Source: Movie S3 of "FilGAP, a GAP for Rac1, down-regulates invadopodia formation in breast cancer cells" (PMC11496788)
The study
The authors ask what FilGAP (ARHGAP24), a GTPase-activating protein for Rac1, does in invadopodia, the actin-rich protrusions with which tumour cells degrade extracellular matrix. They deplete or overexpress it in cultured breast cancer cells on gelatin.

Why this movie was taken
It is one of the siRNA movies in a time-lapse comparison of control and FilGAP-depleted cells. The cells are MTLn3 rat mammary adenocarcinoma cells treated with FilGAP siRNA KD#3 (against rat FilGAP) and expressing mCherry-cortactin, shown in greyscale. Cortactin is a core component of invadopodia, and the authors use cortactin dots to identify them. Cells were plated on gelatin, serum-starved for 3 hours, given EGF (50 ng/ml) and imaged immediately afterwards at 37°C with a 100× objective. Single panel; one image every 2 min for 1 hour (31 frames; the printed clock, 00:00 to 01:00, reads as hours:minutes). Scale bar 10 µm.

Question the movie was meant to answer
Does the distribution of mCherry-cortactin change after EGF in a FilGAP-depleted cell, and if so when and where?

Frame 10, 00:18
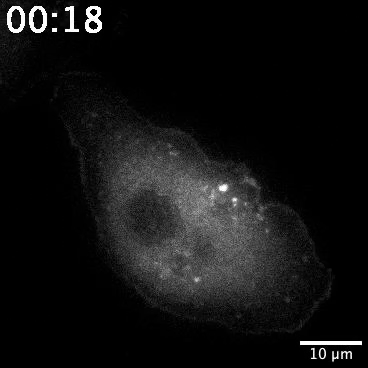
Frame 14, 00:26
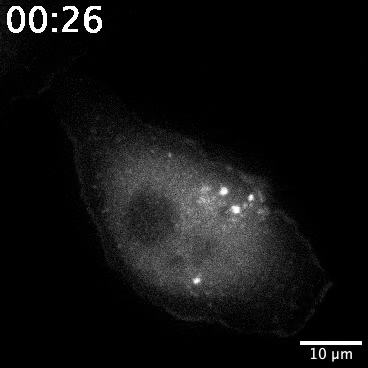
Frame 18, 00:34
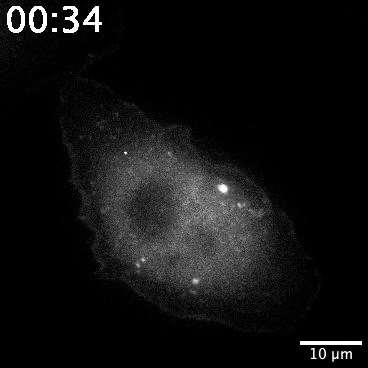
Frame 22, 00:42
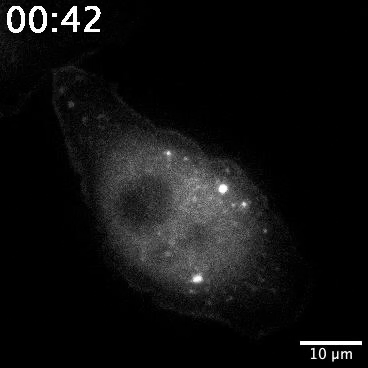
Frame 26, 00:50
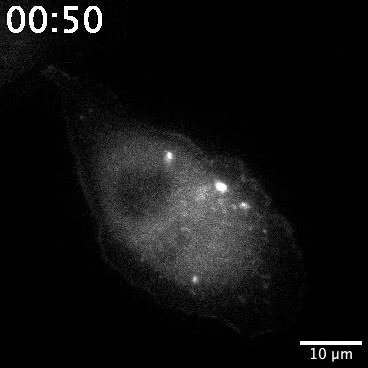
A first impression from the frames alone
The 'dot beside the ruffle' is probably two fixed cortactin addresses about 1.6 µm apart that switch on separately. The notes treat this as one dot that splits, merges and drifts. Across the close-ups, cortactin keeps returning to two spots. The inner one is lit at 00:18, 00:24–00:30, 00:42, 00:50 and 00:58. The outer one is lit at 00:20–00:22, at 00:28–00:30 and in most frames from 00:36 on. At 00:30, 00:42, 00:50 and 00:58 both are visible, and at 00:32 one intermediate body replaces them. An apparent jump could therefore be a change in which address holds branched actin, not a moving particle. Two places that outlive their actin suggest a lasting ventral adhesion, matrix feature or membrane scaffold. A vesicle leaving the ruffle would more likely wander. Positions are my estimates from the sheets.

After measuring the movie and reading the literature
One lasting cortactin spot, one intermittent neighbour
Beside the ruffling edge of this one cancer cell, a cortactin spot stays at the same place for nearly an hour, while cortactin comes and goes about 1.7 micrometres away, possibly by repeated use of one place.

What is missing comes first. The claim of a re-used place needs faster imaging and a scaffold or matrix marker, which this movie lacks, and the statistical test that could be run is fragile. Moving whole tracks at random gives as many inner bouts in 20 of 500 trials, but the sixth bout depends on treating frame 16 as separate from frames 13-15. With five dark-separated bouts, 157 of 500 trials do as well. The proposed 'switch' also fails: inner and outer signals do not alternate (Spearman +0.25, not significant).

What is seen, in one cell, is as follows. The outer spot is found in 28 of 30 frames from two minutes after EGF, with about 0.15 µm jitter about a slow linear drift. It was dim, not off, where the first reader had it off. The inner position is occupied in 12 of 30 frames, 1.74 ± 0.13 µm away, from 00:02 to 01:00; the search radius narrows that spread. Of 44 detections along the joining line, 28 lie near outer, 13 near inner and 3 between. So two groups are better supported than a continuum, and since both are lit together in 12 frames one shuttling particle is not the general account. A local merge at frames 16-18 remains possible, and a third spot lights in frames 13-16.

Three other spots drift similarly while the nuclear shadow and the cell edge move more. This suggests spots held ventrally rather than carried by the nucleus. What holds them was not imaged.

In other movies, a looser screen without a chance level finds places lit in several bouts in 3 of 5 (GFP control, R175A, Rac1), none in mock or KD#1. The two-place pattern was not tested there. With one cell each, nothing follows about FilGAP.

The paper counts new spots only; Fig. 4D shows this cell's first ten minutes and Fig. 5K the same assay. The nearest paper opened, on dendritic-cell podosomes, shows integrin arrays hosting repeated actin cores at the same or adjacent sites, and hour-long invadopodia are known. What is left is a candidate carcinoma example. My best reading is two neighbouring invadopodia or precursors, one lasting and one re-formed (0.45), against a lasting one beside independent short-lived spots (0.35). If real, counts of 'new' invadopodia could include returns. Imaging every 5-10 s with Tks5 or beta1 integrin on labelled gelatin would decide.

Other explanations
(1) One persistent outer invadopodium plus independent short-lived spots in a patch where assembly is frequent. 0.35. For: 5 or more bouts are common by chance (157/500), inner scatter, third spot in frames 13-16. Against: 12 frames in one disc and similar offset over the hour, both weakened by lingering spots and the search radius.
(2) A body that splits, merges and moves, at least locally. 0.12. For: frames 17-18 intermediates; from frame 16 to 17 inner aperture 3412 to 683 and outer 3461 to 6424. Against: both lit in 12 frames. A merge cannot be excluded at 2-min sampling.
(3) Cortactin-coated vesicle or macropinosome from the ruffle. 0.05. Against: outer stays put for 58 min, although a tethered body is possible.
(4) Focus or threshold effects creating the inner's gaps. 0.03 as the whole account. For: inner is dim rather than absent in several frames. Against: outer remains visible in those frames.

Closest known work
PMC4179490 (opened), nearest: dendritic-cell podosomes, where long-lived beta2-integrin arrays host repeated actin cores at the same or adjacent sites (about 17 ± 3% of sites). Same: a core signal returning at or beside an old place. Differs: leukocyte podosomes with integrin imaged. Left as new: only a candidate example with cortactin in one EGF-stimulated carcinoma cell.
PMC5388532 (opened): Tks5 invadopodium lifetimes 16.7 and 65.9 min in fibroblasts, so an hour-long spot is ordinary. No return in passages read.
PMC4103095 (opened): automated tracking of invadopodium puncta, including lifetimes over 1 h; no return in passages read.
PMC5099927, PMC10006204, PMC5765046, PMC4377574: search openings only, not opened.

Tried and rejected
Fiducial tracking with wrong coordinates, redone. Smoothed phase correlation follows the cell body and was not used. First nucleus tracker failed with NaNs; the replacement is rough and jumps by up to 15 px between frames. Detection-level Monte Carlo overstates significance. Union photometry gives negative values and was not used. Alternation: tested, not found. Single shuttling particle: rejected as general account. Not run: the track null with frames 13-16 joined; a null for the other-movie screen; the pair test in other movies. Cannot be run on these data: faster sampling, matrix, integrin or Tks5.

